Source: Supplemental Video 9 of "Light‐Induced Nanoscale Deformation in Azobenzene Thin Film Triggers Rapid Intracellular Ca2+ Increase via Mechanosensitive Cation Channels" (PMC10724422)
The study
The authors grow MDCK II cells (dog kidney epithelial line) as a monolayer on a light-responsive azobenzene film. Scanning the film with a laser moves the material under the cells by nanometres, and they study calcium in the cells, both those directly over the moved region and those around it.

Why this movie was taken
It is a comparison experiment without film stimulation. A single target cell is instead approached from its apical (top) side with a glass patch pipette on a micromanipulator. The cells stably express jRCaMP1b, a red calcium indicator shown here in grey (brighter when calcium rises); its expression level differs from cell to cell. No drug or knockout is mentioned. Single panel, widefield fluorescence, 40x objective. The printed clock runs from 0 to 126 s over 361 frames (about 0.35 s apart). Scale bar 20 µm. The target cell and the moment of contact are not marked in the first and last frames or stated in the text.

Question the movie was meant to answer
Does calcium change in the monolayer when one cell is mechanically stimulated from above, and if so, in which cells and when?

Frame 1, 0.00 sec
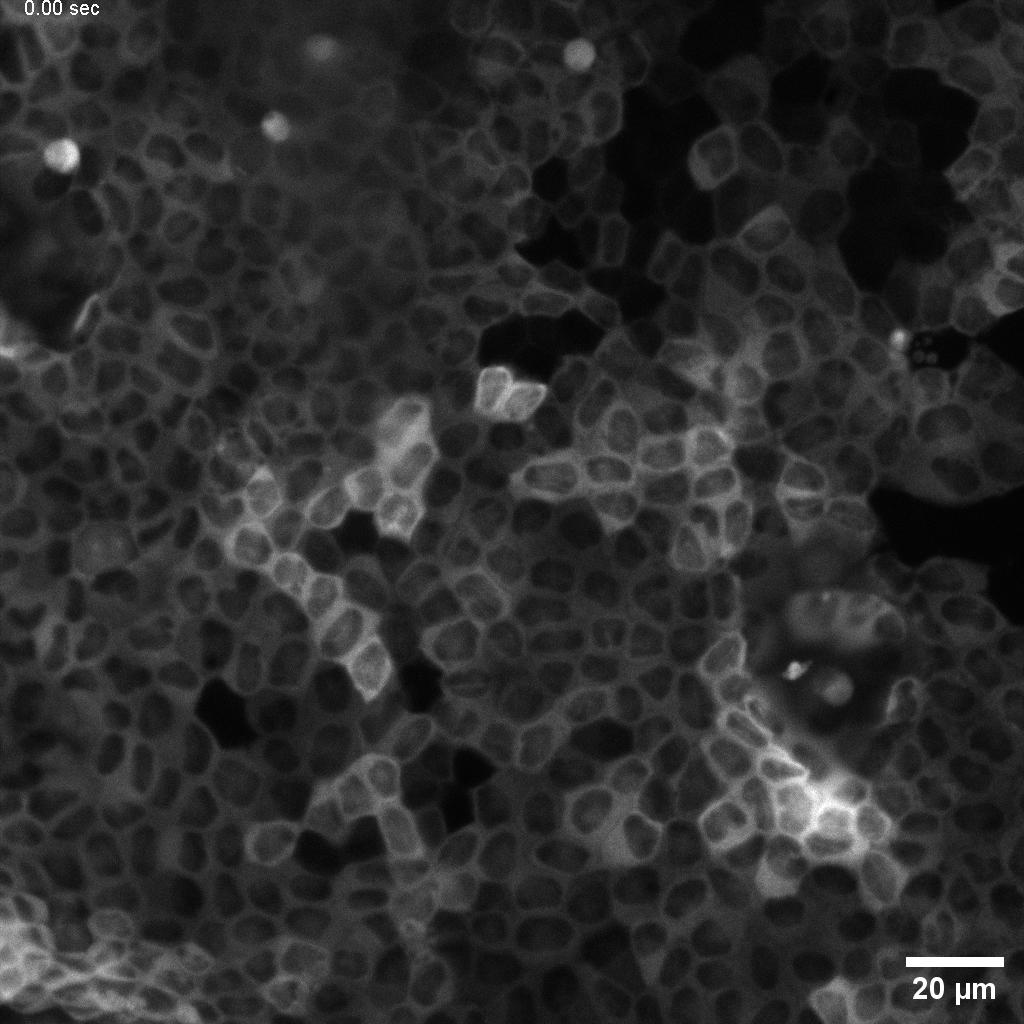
The MDCK II cells form a nearly continuous, tightly packed epithelial sheet, joined by tight and adherens junctions, with their apical sides facing the medium. Resting epithelial cells keep cytosolic calcium near 100 nM by pumping it out of the cell and into the ER. In other work, pressing on such a cell raises calcium through mechanosensitive channels such as Piezo1, or through tears in the membrane, and IP3 receptors then amplify the rise from the ER. The signal can reach neighbours through gap junctions or through released ATP acting on P2Y receptors. Touching one cell from above tests whether it responds alone or recruits the sheet, and the delay with distance should help tell these apart.

The sheet is probably at rest, with no focal flare or ring of activated cells around a centre. jRCaMP1b mostly fills the cytoplasm and leaves the nuclei darker. The brightest cells lie in chains and small clusters, which fits sister cells inheriting high expression, though one frame cannot exclude raised calcium in them. The darkest patches are probably weak or non-expressing cells, or gaps, and the bright round bodies are probably extruded or dying cells. Cells in one wedge-shaped band, tapering toward the central bright cluster, look blurred, probably because the glass pipette already hangs above them. Each cell must therefore be judged against its own baseline.

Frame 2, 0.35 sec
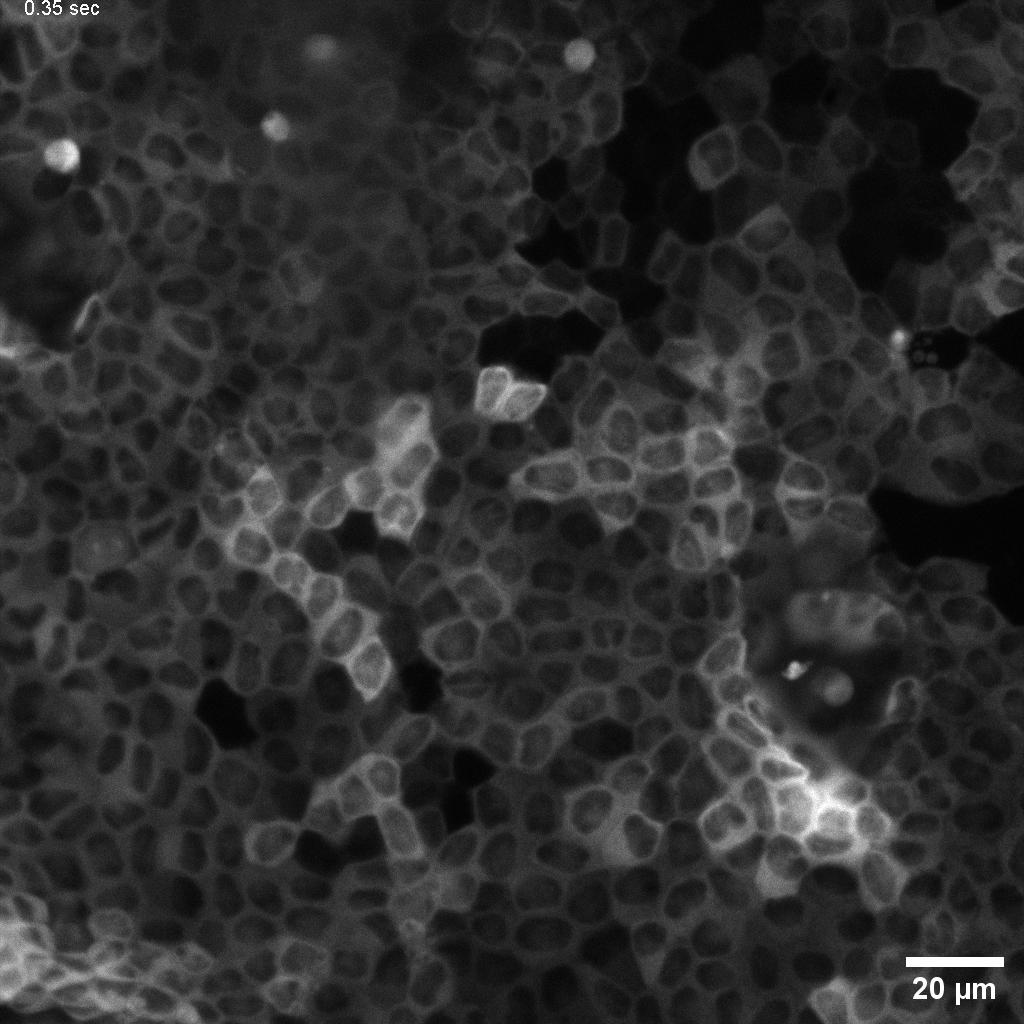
The monolayer shows no calcium response over this 0.35 s. Each cell keeps the jRCaMP1b brightness it had, including the bright chains and clusters, and no cell flares against its own baseline or passes a signal to a neighbour. Cell outlines also hold their places, with no dimpling or sideways pull to suggest that the pipette is already pressing on a cell.

The steady bright cells fit high indicator expression, but the interval is too short to exclude a sustained calcium rise, since epithelial calcium transients usually last seconds to tens of seconds. The two frames together give a quiet baseline, in which calcium entry and leak are probably balanced by pumping out of the cell and into the ER.

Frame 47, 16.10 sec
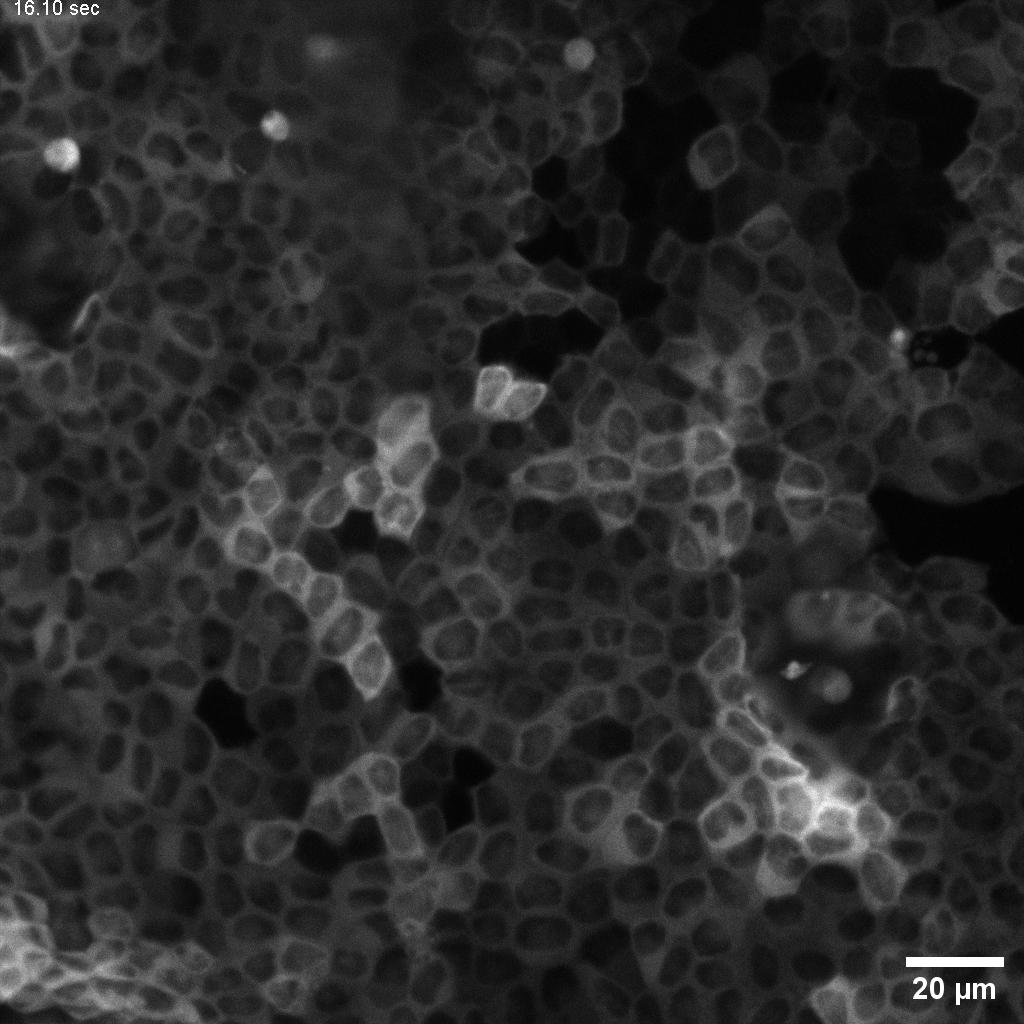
The monolayer stays quiet for these 16 s while the pipette is probably still being positioned above it. No cell brightens abruptly against its own baseline, and no rise passes between neighbours, so neither a single-cell response nor a wave has started. The wedge of blurred cells, probably lying under the out-of-focus glass, slides sideways by about 10 µm and comes to point at the central bright cluster. The cells below it do not react, which suggests that glass moving in the medium is not a sufficient stimulus here.

The jRCaMP1b signal fades by about 7% across the sheet, in separate cells at once and without a centre. That is more likely bleaching or a small focus change than a coordinated fall in calcium. The bright chains and clusters persist throughout, longer than many brief epithelial calcium transients would last, which strengthens the case for high indicator expression, though a sustained calcium rise is still possible.

Cell borders keep their arrangement, with no clear indentation or dragging. The pipette has probably not yet loaded its target, although a light touch too weak to open enough mechanosensitive channels would look the same. This quiet stretch also shows that spontaneous calcium transients are rare here, so a later focal flare would be easier to attribute to the stimulus.

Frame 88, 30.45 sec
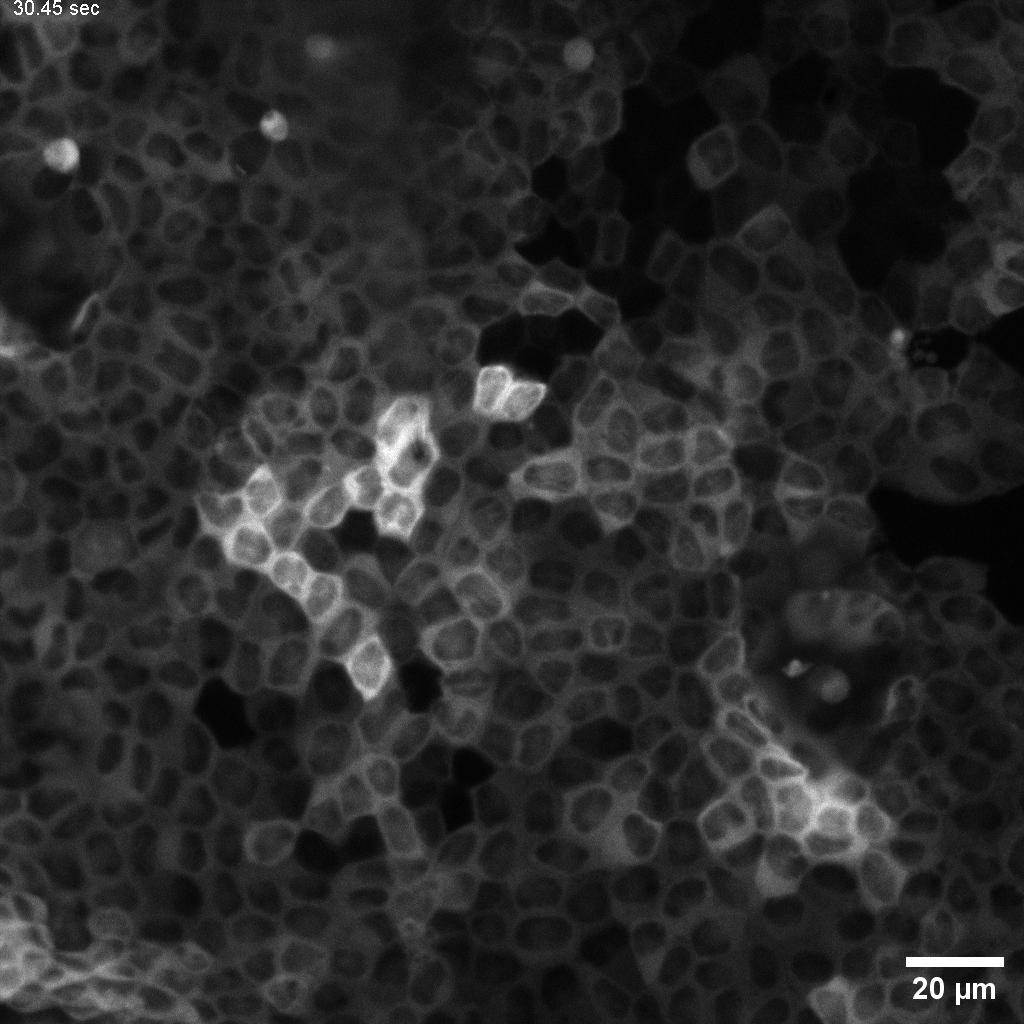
The pipette has probably pressed onto its target, and a calcium wave is now spreading through the sheet. The blurred wedge settles over the central bright cluster by about 19 s and shifts again at about 22.5 s, just as a dark pit about 3 µm wide appears over the nucleus of one cell there. That cell's calcium starts to rise within about 0.7 s, by 23.1 s, consistent with mechanosensitive entry or a membrane tear. Its touching neighbours wait until about 25.5 s. The response then reaches cells about 45 µm away by 28 s and about 60 µm away by 30 s, a front of roughly 7 µm/s, similar to ATP-driven waves elsewhere (PMC12153901). Distant clusters stay at baseline.

The pause before the neighbours respond, and the delay with distance, argue for a relayed signal rather than direct contact with each cell. The order is not strictly cell to cell: a cell 30–35 µm from the target rises by about 26 s, ahead of the cells between them, which follow at about 27 s, and one chain cell lags its outer neighbour by about 1 s. That fits diffusing ATP with variable P2Y sensitivity, though gap-junction relay remains possible. The chains' further rise shows that jRCaMP1b was not saturated, supporting high expression as the reason for their resting brightness.

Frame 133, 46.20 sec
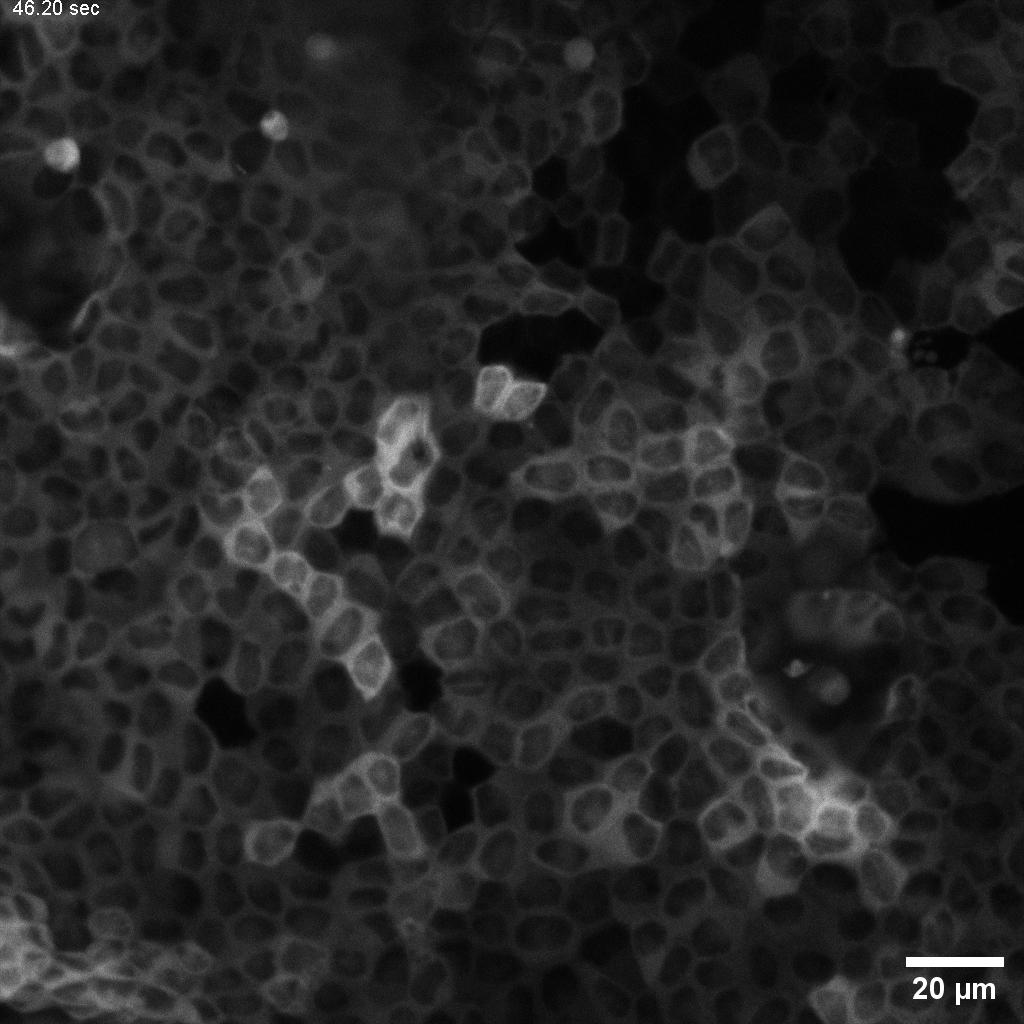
The calcium wave moves outward while the cells it has already crossed begin to recover. A group about 80 µm from the target, below the chain, rises at about 35 s, and cells 60–65 µm away across the sheet rise at about 36 s, so the spread is uneven with direction. The front slows to 2–3 µm/s between 33 and 38 s, and almost no new cells join after about 43 s, when it has reached roughly 75–90 µm. The rise is also smaller there, about 20–30% in the outer cells against 55–80% in the target and the chain. A slowing, weakening front is expected if a diffusing messenger such as ATP is diluted and degraded. The brightest far cluster, about 100 µm away or more, shows no rise.

Nearer the target, the chain cells dim after peaking at about 31–34 s, probably as SERCA and plasma-membrane pumps clear calcium while P2Y and IP3 signalling wane. The target and its touching neighbours also dim but stay bright. The pit persists and the blurred wedge above it has not moved since the flare, so the tip is probably still in place. Calcium therefore begins to fall even though the cell is probably still being pressed.

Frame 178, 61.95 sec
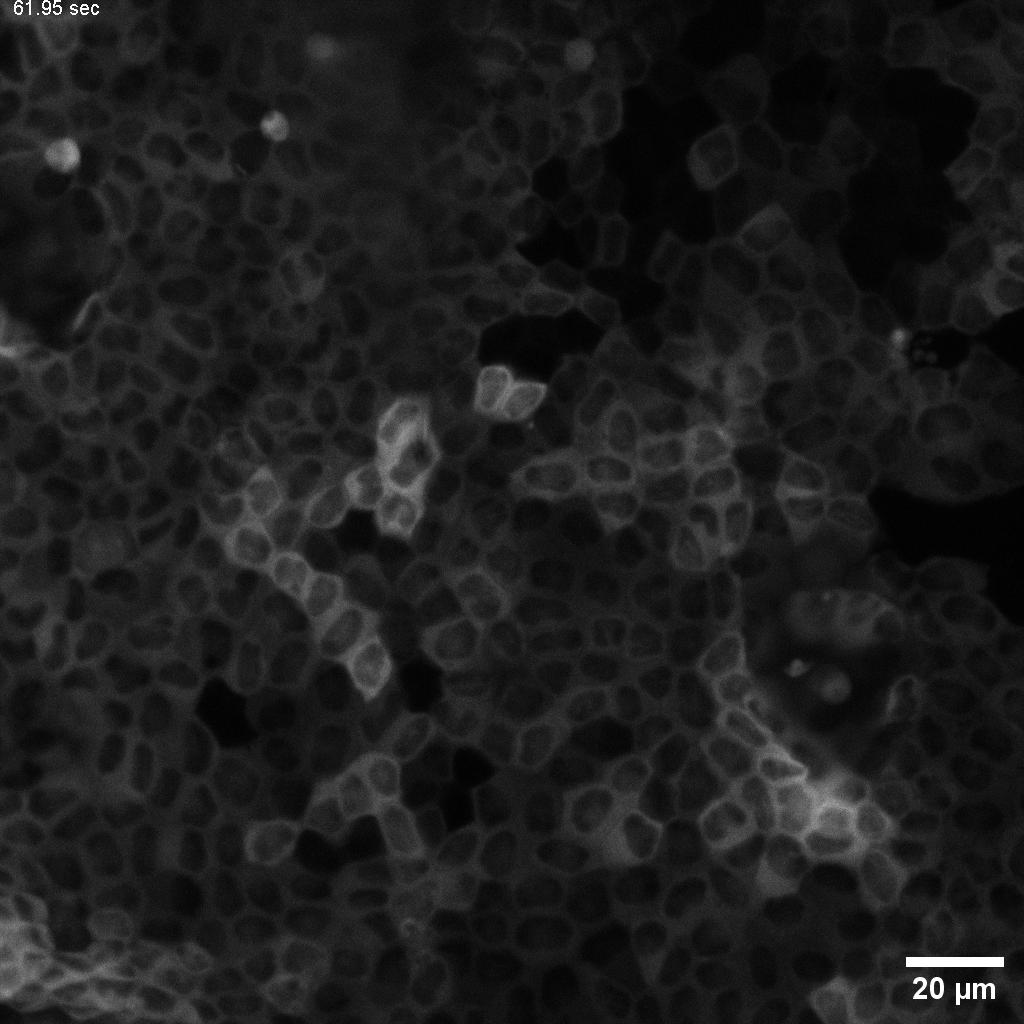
The sheet is now recovering: the wave has stopped recruiting cells, and calcium is falling back in those it crossed. The chain, the group below it and the cells across the sheet dim gradually together, with no new front, second wave or clear oscillation. ATP, if it is the messenger, has probably been diluted and degraded below the level that drives P2Y–IP3 release, leaving SERCA and plasma-membrane pumps to outpace entry. Cells the wave never reached lose about 16% of their signal over this interval, probably by bleaching, while the cells it crossed near the target lose nearly 30%, so calcium clearance is real and comes on top of the fade. Judged against unreached cells, most responders are within about 6% of baseline by now.

The target and its touching neighbours recover more slowly, still about 16% above baseline on the same comparison, which points to lingering calcium there and not only to high expression. The pit persists and the pipette's blurred outline has not moved, so the tip is probably still in place, yet no renewed flare follows. That fits channels that inactivate or a resealed membrane. The target also keeps its jRCaMP1b and shape, arguing against a large unrepaired tear, through which the protein should leak out.

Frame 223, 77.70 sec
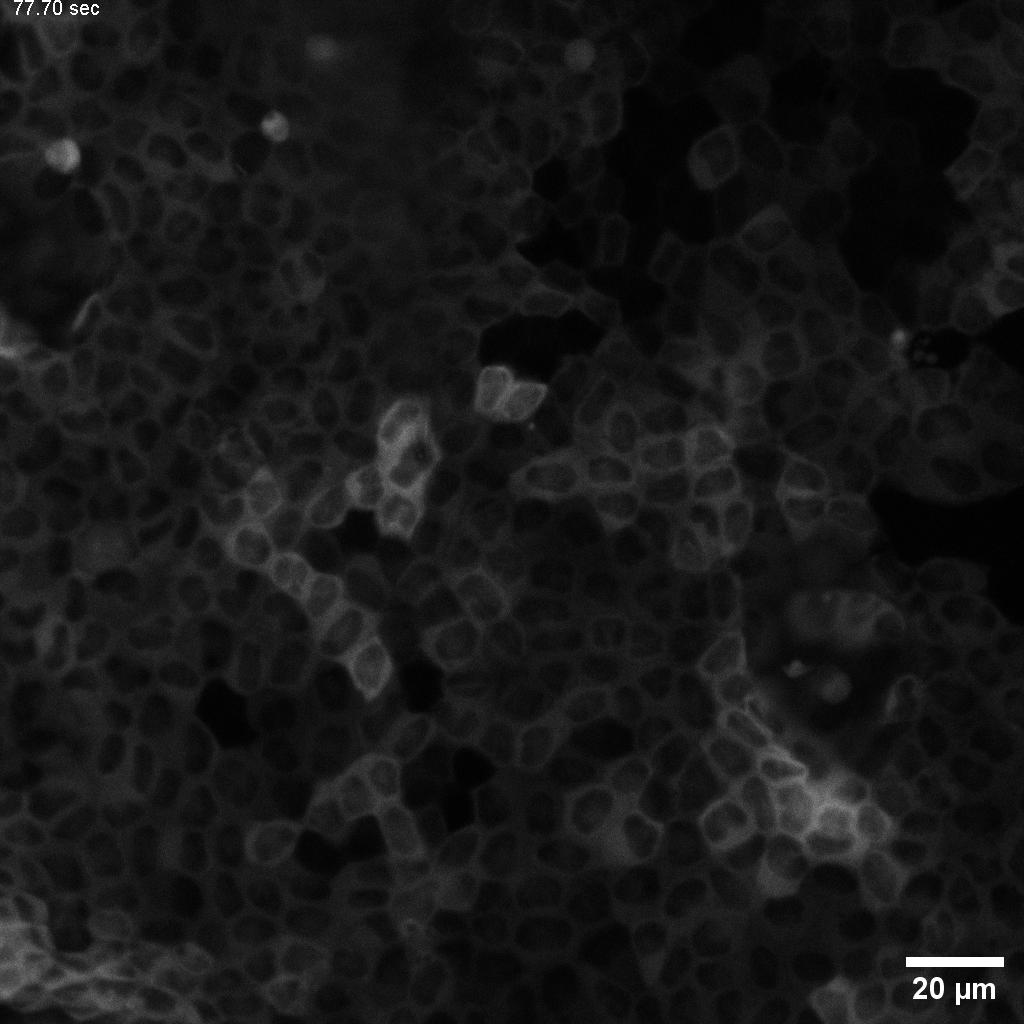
The sheet finishes most of its recovery, with calcium in the responding cells reaching about its earlier level by 65–70 s and no cell newly recruited. The cells the wave crossed lose about a quarter of their jRCaMP1b signal over this interval and the unreached cells, including the far bright cluster, just under a fifth. Most of the fade is therefore bleaching, with the last calcium clearance on top. The target and its touching neighbours remain about 8% above baseline after allowing for that fade. Such a tail is expected as SERCA and plasma-membrane pumps work on ever less calcium, though a small residual entry or IP3-driven leak at the pressed cell could also prolong it.

The pit in the target stays in place, but from about 70 s a small bright spot becomes visible within it, probably indicator-filled cytoplasm bulging toward or into the pipette mouth, though debris or a reflection from the glass is possible. Neither the target nor its touching neighbours flare again. The pipette's blurred outline has not moved, so steady indentation is probably not enough to keep the signal going, which fits a response to the onset of loading. The target still keeps its indicator and outline, so it shows no sign of lysis.

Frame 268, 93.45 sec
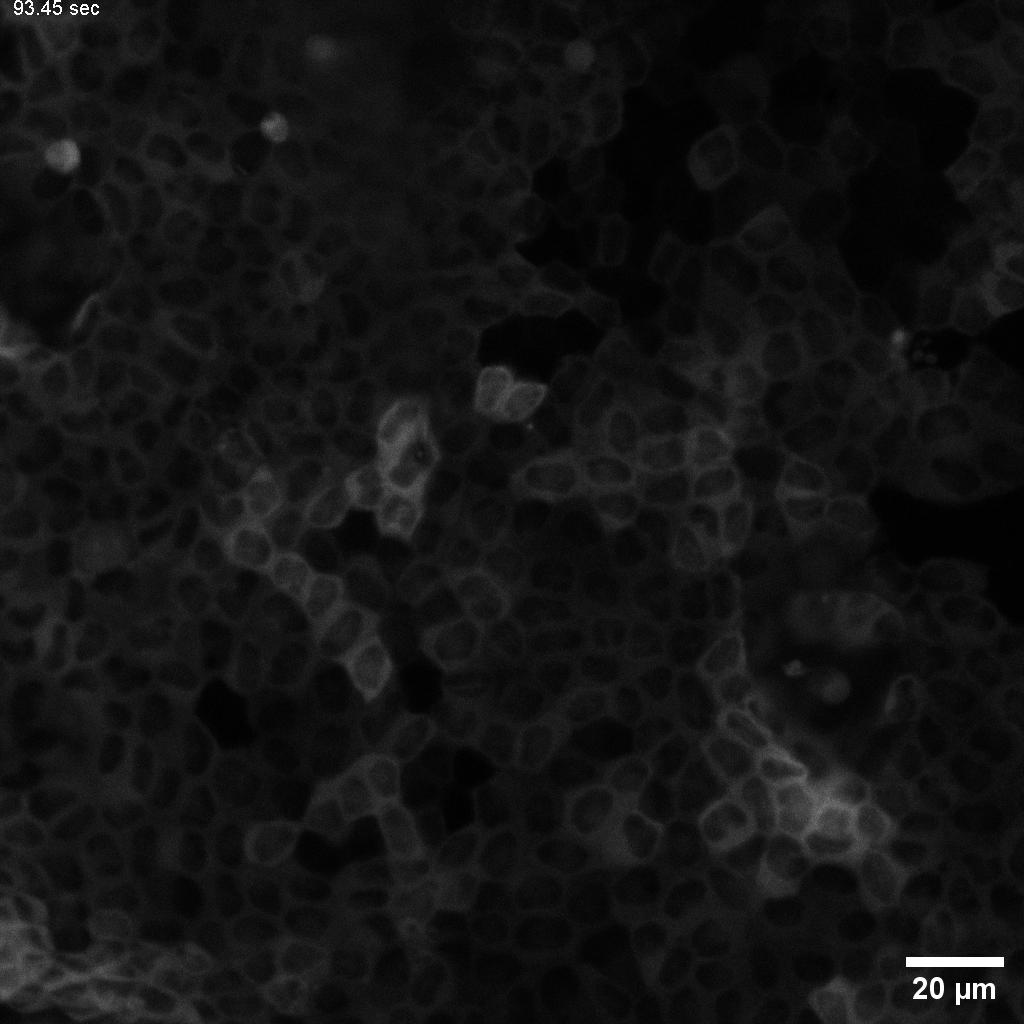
The sheet is close to rest, with calcium in the cells the wave crossed probably near baseline. The chain, the group below it and the cells across the sheet lose about a fifth of their jRCaMP1b signal, smoothly and without a front or rebound. Cells the wave never reached lose nearly as much, about 18%, so bleaching probably accounts for almost all of this decline. Only the target and its touching neighbours still drop slightly more than the unreached cells, as expected if the last of their extra calcium is being cleared.

The absence of a second wave, about 70 s after the first flare, suggests that the target is no longer releasing enough messenger to drive its neighbours. P2Y desensitisation or partly emptied ER stores could also keep them quiet. The pit remains in the target, and the spot within it stands out more as the rest of the cell fades, as it would if cytoplasm keeps gathering at the tip. The pipette's outline stays in place above, so the cell is probably still being pressed. It keeps its indicator and its borders with its neighbours, and has therefore survived so far without obvious lysis or extrusion.

